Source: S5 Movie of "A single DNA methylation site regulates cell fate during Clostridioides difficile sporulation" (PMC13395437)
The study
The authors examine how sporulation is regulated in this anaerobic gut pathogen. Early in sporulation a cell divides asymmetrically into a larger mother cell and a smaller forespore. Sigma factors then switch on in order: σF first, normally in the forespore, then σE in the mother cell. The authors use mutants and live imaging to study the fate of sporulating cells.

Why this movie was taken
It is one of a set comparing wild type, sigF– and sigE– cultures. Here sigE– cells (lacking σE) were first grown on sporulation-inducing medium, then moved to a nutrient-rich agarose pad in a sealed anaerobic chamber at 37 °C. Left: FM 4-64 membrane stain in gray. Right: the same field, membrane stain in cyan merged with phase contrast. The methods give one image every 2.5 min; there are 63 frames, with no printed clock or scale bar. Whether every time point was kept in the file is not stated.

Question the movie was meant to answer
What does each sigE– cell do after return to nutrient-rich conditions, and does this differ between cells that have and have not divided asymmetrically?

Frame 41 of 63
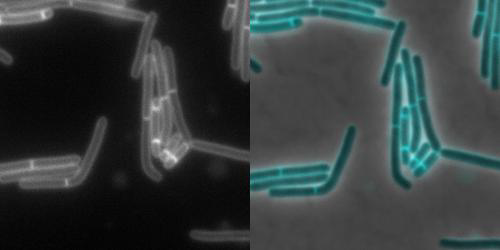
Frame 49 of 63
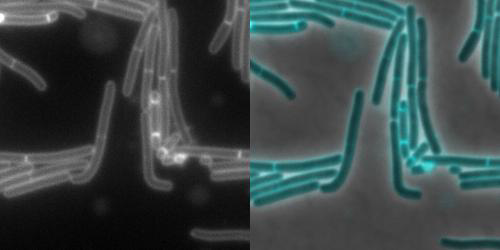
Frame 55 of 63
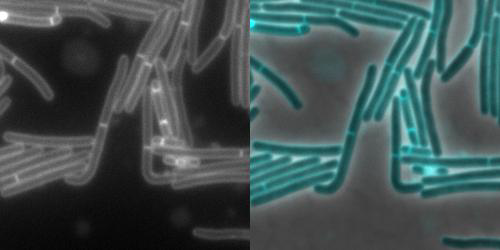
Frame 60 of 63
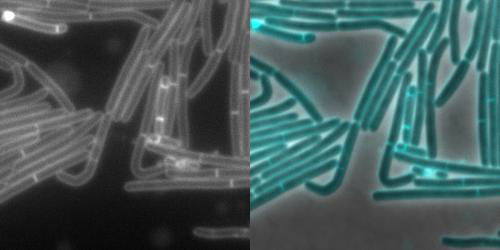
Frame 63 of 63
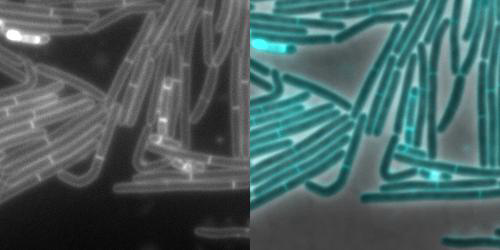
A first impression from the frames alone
Compartments of one arrested cell appear to fail one after another: stained end first, mother cell much later, opposite small compartment spared. Seen: the far end stains intensely from about frame 47 while the adjoining mother cell stays phase-dark for over half an hour. FM 4-64 then extends from that end in frame 61 and the mother cell is filled and shortened by frame 63, while the compartment beyond the polar septum stays dim. Inference: this may be a disporic cell in which one forespore dies first and its septum later gives way, while the other septum holds. It would suggest that septa act as firebreaks and that a dead forespore can endanger its mother cell.

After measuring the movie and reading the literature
Arrested spore-forming cell fails compartment by compartment
In one arrested sporulating bacterium a small end compartment was already filled with dye while the large middle compartment stayed intact for about half an hour; the middle then filled and shrank while the small compartment at the other end stayed dark and unchanged, but nothing shows that the first failure caused the second.

What cannot be tested here comes first: there is no cytoplasmic marker or permeability dye, and too few cells to compare mother-cell failure with and without a stained end. Cause is untested.

Cells lacking sigma-E stop after asymmetric division and often place a septum at both poles, leaving a mother cell between two small forespores. One such cell, at the left edge of this movie, shows the first reader's sequence, and it is the only cell that shows all of it. From frame 47 its far end is saturated with FM 4-64, while the adjoining mother cell keeps a flat signal (115-121) and stays phase-dark to frame 60, about 32 minutes. In frame 61 the mother fills in one step; by frames 62-63 it has shortened by roughly 40% and lost most of its phase contrast. The compartment behind the opposite septum keeps its size and darkness, although its fluorescence rose from 119 to 147, probably spill-over, and it is followed only to frame 63.

One part of the timing fails. Between frames 46 and 47 the cell slid about 3 pixels into view, and at equal distance from the opposite septum frame 46 is already as bright as later frames. The end may have been stained much earlier.

The likeliest reading is that compartments of a disporic cell, sealed by septa, lose integrity separately. In 3 of 3 mother failures found by eye in two sigE- movies, a compartment past a septum stayed phase-dark for as long as it could be followed: this cell, a cell in the central cluster (to about frame 52) and a disporic cell in S6 (to frame 63). That complete septa act as barriers is not surprising.

That a dead forespore endangers its mother is not supported. Only 1 of 3 mother failures had an end stained beforehand, and of 2 stained-end cells 1 kept its mother to the end of the movie, 31 frames later. That cell's later fate is unknown, and in favour of the idea the brightest material in frame 61 lies at the stained end. A modest effect cannot be excluded. Nor is the stained end proven to be a dead forespore: stacked membranes or an attached dead neighbour remain possible.

The paper says only that divided sigE- cells do not resume growth; S12 Fig stops at 135 min, before this failure, and leaves the bright end unlabelled. The nearest paper opened, PMC3789829, reports disporic sigE mutants and lysis of wild-type sporulating cells. Only the order of failure within a cell would be new.

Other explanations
1. Causal chain (dead forespore, then its septum gives way). FOR: in frame 61 the brightest material and a lump are at the stained end. AGAINST: one S6 stained-end cell keeps its mother from frame 32 to 63; 2 of 3 mother failures had no stained end; the opposite septum also saturates in frame 61, so the breach is not localised. About 0.15-0.2 (a subset of the disporic reading).

2. Separate dead cell or debris abutting the pole. FOR: origin off-field, no septum resolvable once saturated. AGAINST: coaxial, forespore-sized, stays attached through movement and shortening. About 0.15.

3. Bright end is a membrane-rich or multi-septate pole, not a dead forespore. FOR: sigE- cells make several closely spaced septa; in S6 the bright end grew out of a bright septum over frames 12-33. AGAINST: solid, saturated filling. About 0.15; needs a cytoplasmic marker.

4. Onset at frame 47 as a biological event: unproven; entry into the field accounts for it.

5. Bleaching, focus or display scaling: rejected; mother and opposite septum are stable to frame 60 and the local step at frame 61 is confined to this cell.

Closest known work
Nearest opened: PMC3789829 (opened): C. difficile sigF and sigE mutants form abortive disporic cells and multiple polar septa; Live/Dead staining shows lysis of wild-type sporulating cells at intermediate stages (data not shown). Same: disporic sigE- cells; lysis of sporulating cells. Left as new: only the time order within a cell, one full sequence, and that a compartment past a septum stays dark after mother failure (3 of 3, short follow-up).

PMC3738446 (opened): C. difficile sigE- cells often disporic or with several septa at one pole; no fate over time.

PMC2703783 (opened): B. subtilis engulfed forespores collapse without SpoIIIA/SpoIIQ; engulfed stage, other mutants.

PMC11270862 (opened): septal retraction and miscompartmentalisation in B. subtilis; septum as barrier, but no lysis sequence in passages read.

PMC8809332 (abstract only): fungal septa needed for survival of wall stress.

No paper found on sequential compartment failure in disporic cells.

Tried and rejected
Dating the end-staining: matched-distance profiles show that it coincides with entry into view. Comparing the far-end flank with an ordinary septum at frames 38-43: too similar to decide. First phase measurement used the wrong vertical panel offset and was dropped; offset measured in a check, small aligned patch in a check. The tracker for the S6 bright end lost the spot at frames 31, 59 and 61, so that claim rests on the pictures as well. Failure rate with and without a stained end: not estimated, too few cells and no full count of arrested cells. Mother failures were found by eye, not by exhaustive tracking. A script failed and was rerun.

